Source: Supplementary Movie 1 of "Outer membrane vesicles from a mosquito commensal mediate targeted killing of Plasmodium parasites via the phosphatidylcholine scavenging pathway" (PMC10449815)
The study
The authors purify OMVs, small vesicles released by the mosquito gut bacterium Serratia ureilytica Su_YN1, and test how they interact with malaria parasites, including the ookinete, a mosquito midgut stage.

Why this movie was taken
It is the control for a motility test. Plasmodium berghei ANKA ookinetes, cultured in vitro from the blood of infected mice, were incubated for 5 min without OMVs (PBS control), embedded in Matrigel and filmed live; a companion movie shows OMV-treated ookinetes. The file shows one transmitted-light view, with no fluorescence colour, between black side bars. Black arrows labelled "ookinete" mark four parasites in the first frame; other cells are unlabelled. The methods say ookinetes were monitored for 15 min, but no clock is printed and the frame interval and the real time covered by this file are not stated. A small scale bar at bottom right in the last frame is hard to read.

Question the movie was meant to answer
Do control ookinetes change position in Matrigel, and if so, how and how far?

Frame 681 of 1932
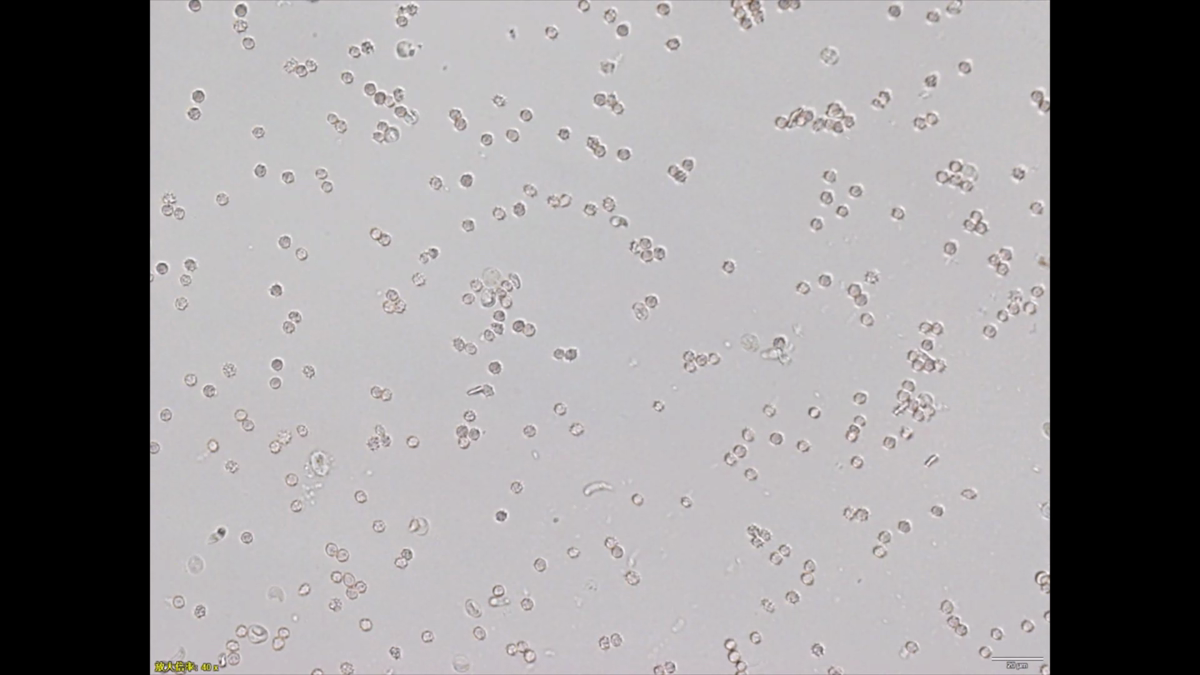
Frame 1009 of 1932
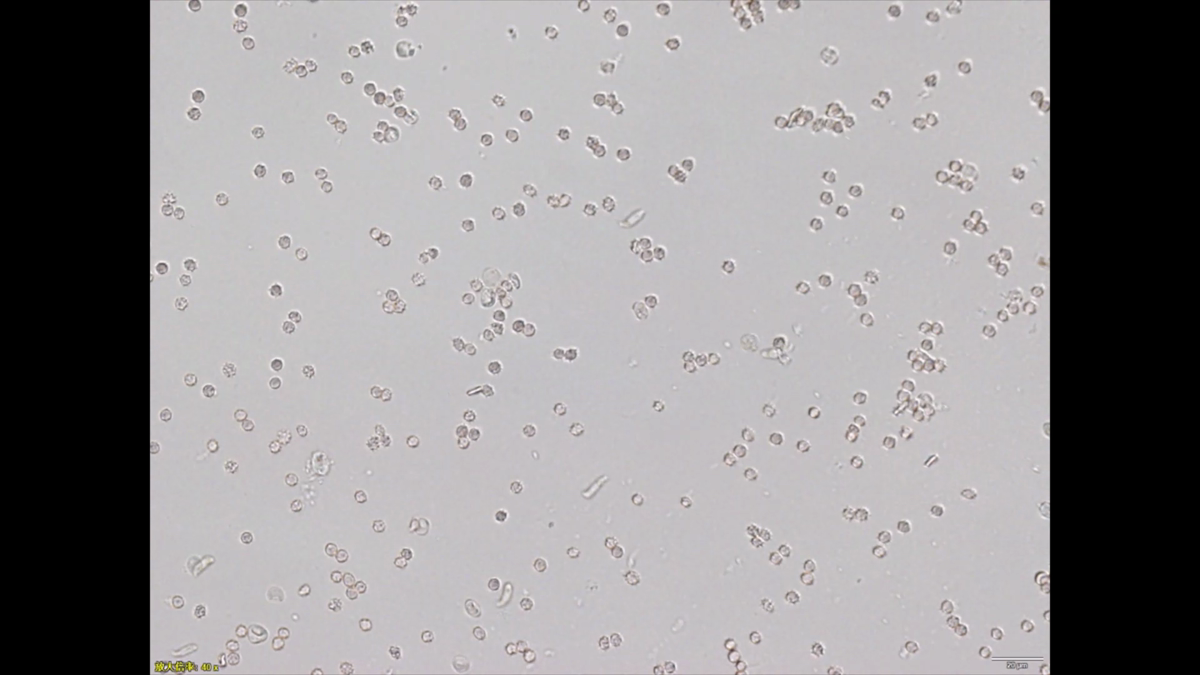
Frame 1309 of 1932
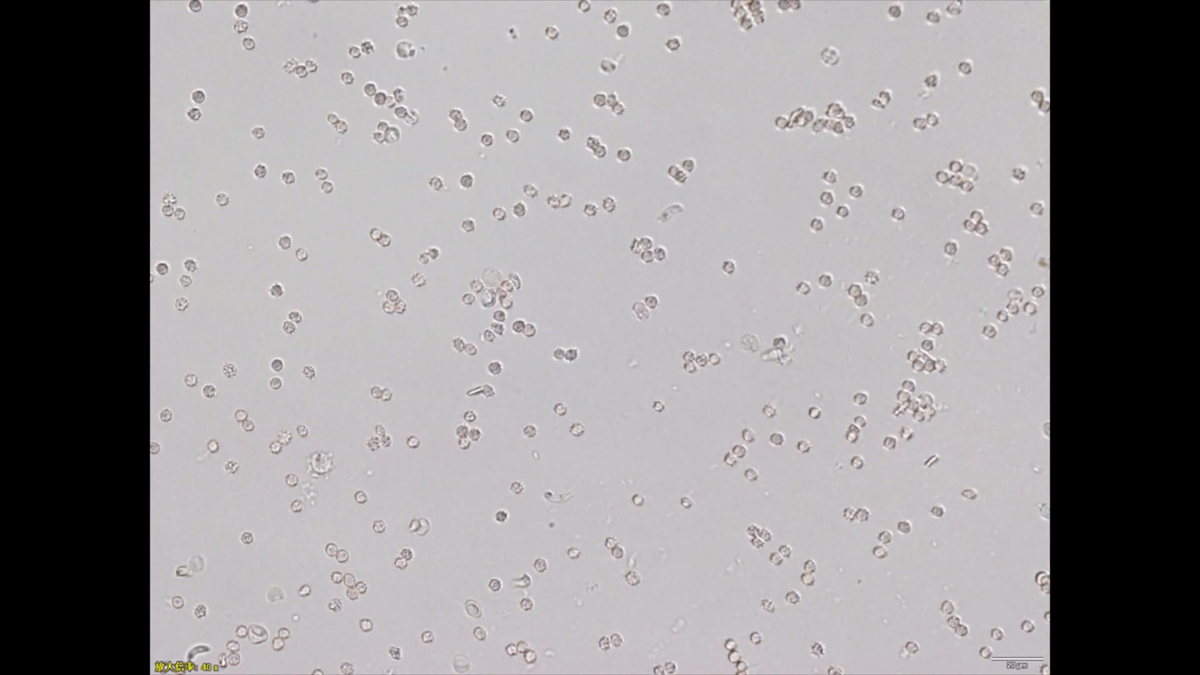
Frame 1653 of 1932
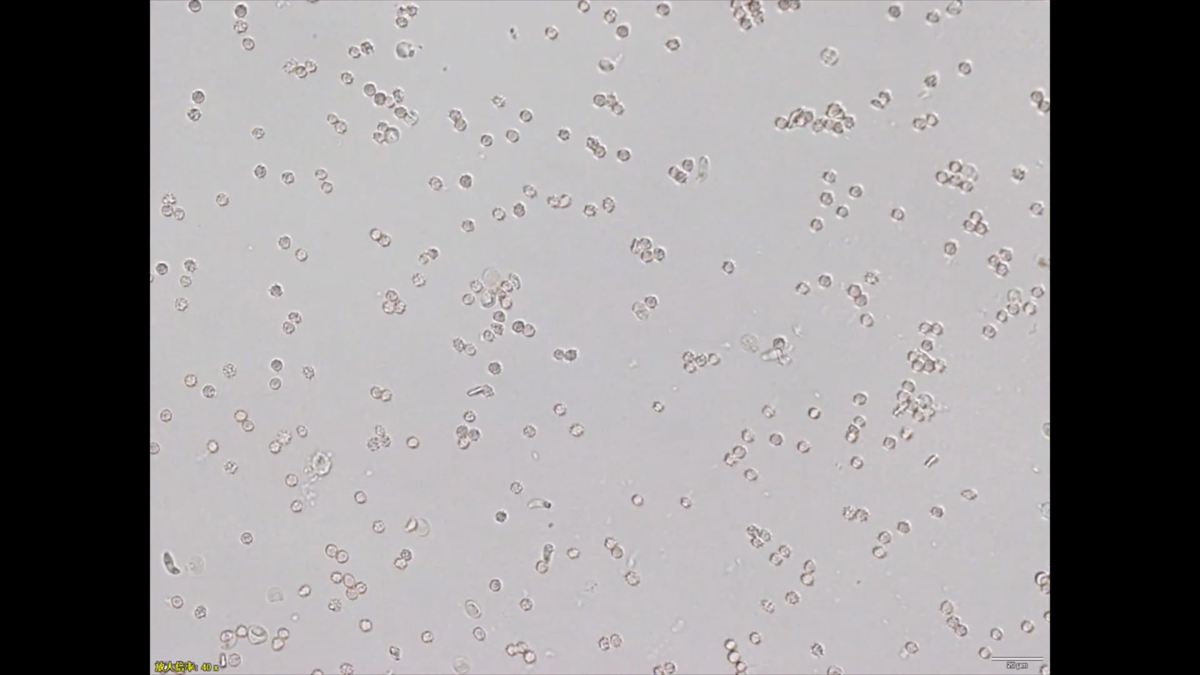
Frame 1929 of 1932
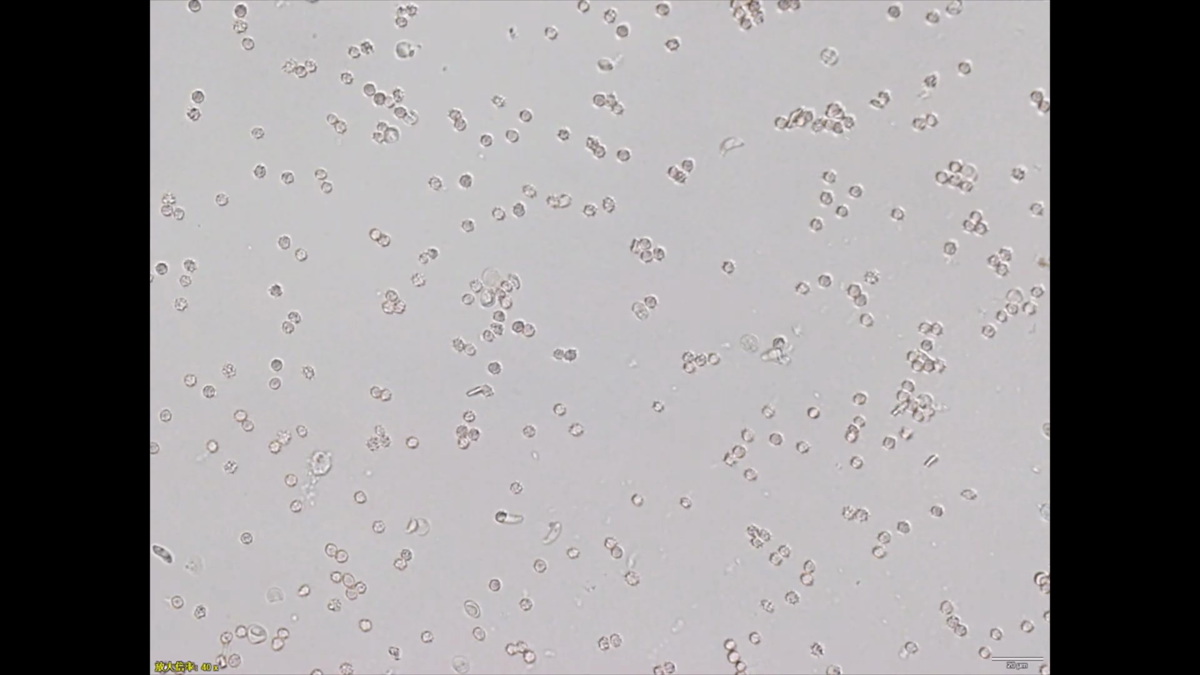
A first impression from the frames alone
Pushed erythrocytes recover differently: some stay displaced, one springs back. The erythrocyte beside the turning lodged crescent shifts about 3 µm at 700–760 and stays there. The kymograph through this crescent shows the body leaving the sampled line near 690 and re-entering near 810, which matches a discrete repositioning. A cell it bends around later moves about 2 µm and relaxes almost fully. The erythrocyte shoved by the corner parasite stays about 4 µm away. Neighbours did not move, so drift is excluded. Ookinetes may yield or tear Matrigel in some encounters and strain it elastically in others, so erythrocytes could act as built-in force probes. Sticking to another cell, or different depths in the gel, could also explain the difference.

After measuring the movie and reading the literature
Pushed blood cells: one stays, one returns
In the control movie, of two red cells that one malaria ookinete pushed and then left, one stayed about 3 µm out of place and one sprang back almost fully; a third cell is still touching its parasite at the end, and two cells cannot say whether the gel tore, yielded or simply held them differently.

What causes the difference cannot be tested here: only two pushes run to completion, with no depth, gel stiffness or clock. What can be seen is modest.

A gliding ookinete must brace against its surroundings, so red cells in the same gel show what it does to them. The first reader named three: two that stay displaced and one that recovers. In 2 of 3 the parasite lets go. Of those, 1 of 2 stays and 1 of 2 returns.

After subtracting neighbours, the median tracked object ends within 0.08 µm of its start and nine in ten within 0.26 µm. Cell A, beside the lodged crescent, is drawn about 0.45 µm toward the parasite, then shoved 3.5 µm as it turns. It recoils slightly and ends at 2.8 µm, alone, long after the parasite has gone. It darkens too, so depth may have changed. The same parasite later bends around cell B, moving it about 1.8 µm. B starts back while still touched and settles at 0.24 µm. Scale is from the 20 µm bar.

Cell C, about 4.1 µm from its start, is not a case of lasting displacement: the pale corner parasite still joins it in the last frame.

Several measurements argue for caution. Another parasite meets a dark erythrocyte late in the movie and hardly moves it. A speck with no visible parasite within about 17 µm shifts about 2.6 µm and stays. A few other objects move 0.7-1.6 µm and were not checked for contact. In the OMV movie some erythrocytes creep without a visible parasite, so that movie is no clean comparison.

A and B differ in push size, geometry, contact time, depth and site. The larger push recovers less, which the first reader listed as a refuting pattern. Pushing in a soft viscoelastic gel explains both; tearing is unseen.

The source paper reports ookinete paths and speed only. The nearest work shows Toxoplasma pulling Matrigel beads that return, with one fibrin example that did not relax in time (PMC9839348). Sporozoite traction work discarded cells whose beads failed to return (PMC12884444), and a gel study suggested ookinetes may displace an occasional red cell (PMC8033522). What remains new is one ookinete and two erythrocytes with different outcomes. Many pushes among beads in a calibrated gel would test it.

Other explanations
1. Recovery set by push size alone, about 15%. For: the larger push recovers less (3.5 versus 1.8 µm). Against: nothing here; n=2 is confounded. This is the first reader's own refuting condition and it is not excluded.
2. Adhesion, about 10%. For: A's small pull toward the parasite before the push. Against: after the parasite leaves, A sits alone and stays put, so holding by a visible cell is excluded; sticking to something unseen is not.
3. Depth as main factor, about 10%. For: A's darkening. Against: a 2.8 µm sideways offset remains.
4. Unset or creeping gel, about 5% as main cause. For: the speck, slow movers, creep in the OMV movie. Against: median residual 0.08 µm, and A moves as the parasite turns.
5. Drift, compression or tracking error, under 2% for A and B: neighbours are subtracted. Two trackers agree for A. B rests on template matching plus enlarged frames, since its ring track failed.
6. For C: parasite still holding the cell, about 95%, seen in a check.

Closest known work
Nearest: PMC9839348 (passages opened): beads in Matrigel are pulled toward moving Toxoplasma and return to their original positions; in fibrin most deformation relaxes, but one illustrated example did not relax back within the recording. Same: gliding apicomplexan, gel, recovery and non-recovery. Differs: beads, another parasite, pulling.
PMC12884444 (passages opened): sporozoite traction on polyacrylamide; cells whose beads did not relax back were discarded. Differs: 2D elastic gel, sporozoites, shifts up to 0.4 µm.
PMC8033522 (passages opened): suggests ookinete movement in the blood bolus may be limited to "the occasional displacement of a red blood cell". Differs: proposed, not measured in the passages read.
PMC4286792 (passages opened) and PMC2742896 (passages opened): ookinete motility assays; no pushed-cell recovery in the passages read.
Left as new: one ookinete pushing two erythrocytes in Matrigel, with measured offsets of 2.8 and 0.24 µm after it left.

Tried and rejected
Ring tracking of B after frame 1600 and of C jumped to the parasite edge (overlay) and was dropped; B was redone by template. Template matching failed on C after contact (score about 0.35-0.55), so C was read by eye and by a tight ring track. A check objects with large shifts but low scores include ookinetes and overlapping cells and were not counted. The control variance map ran out of memory. No relaxation time was fitted: no clock, and B's decay overlaps contact. Contacts were not counted exhaustively in either movie. The OMV movie gave no usable push.

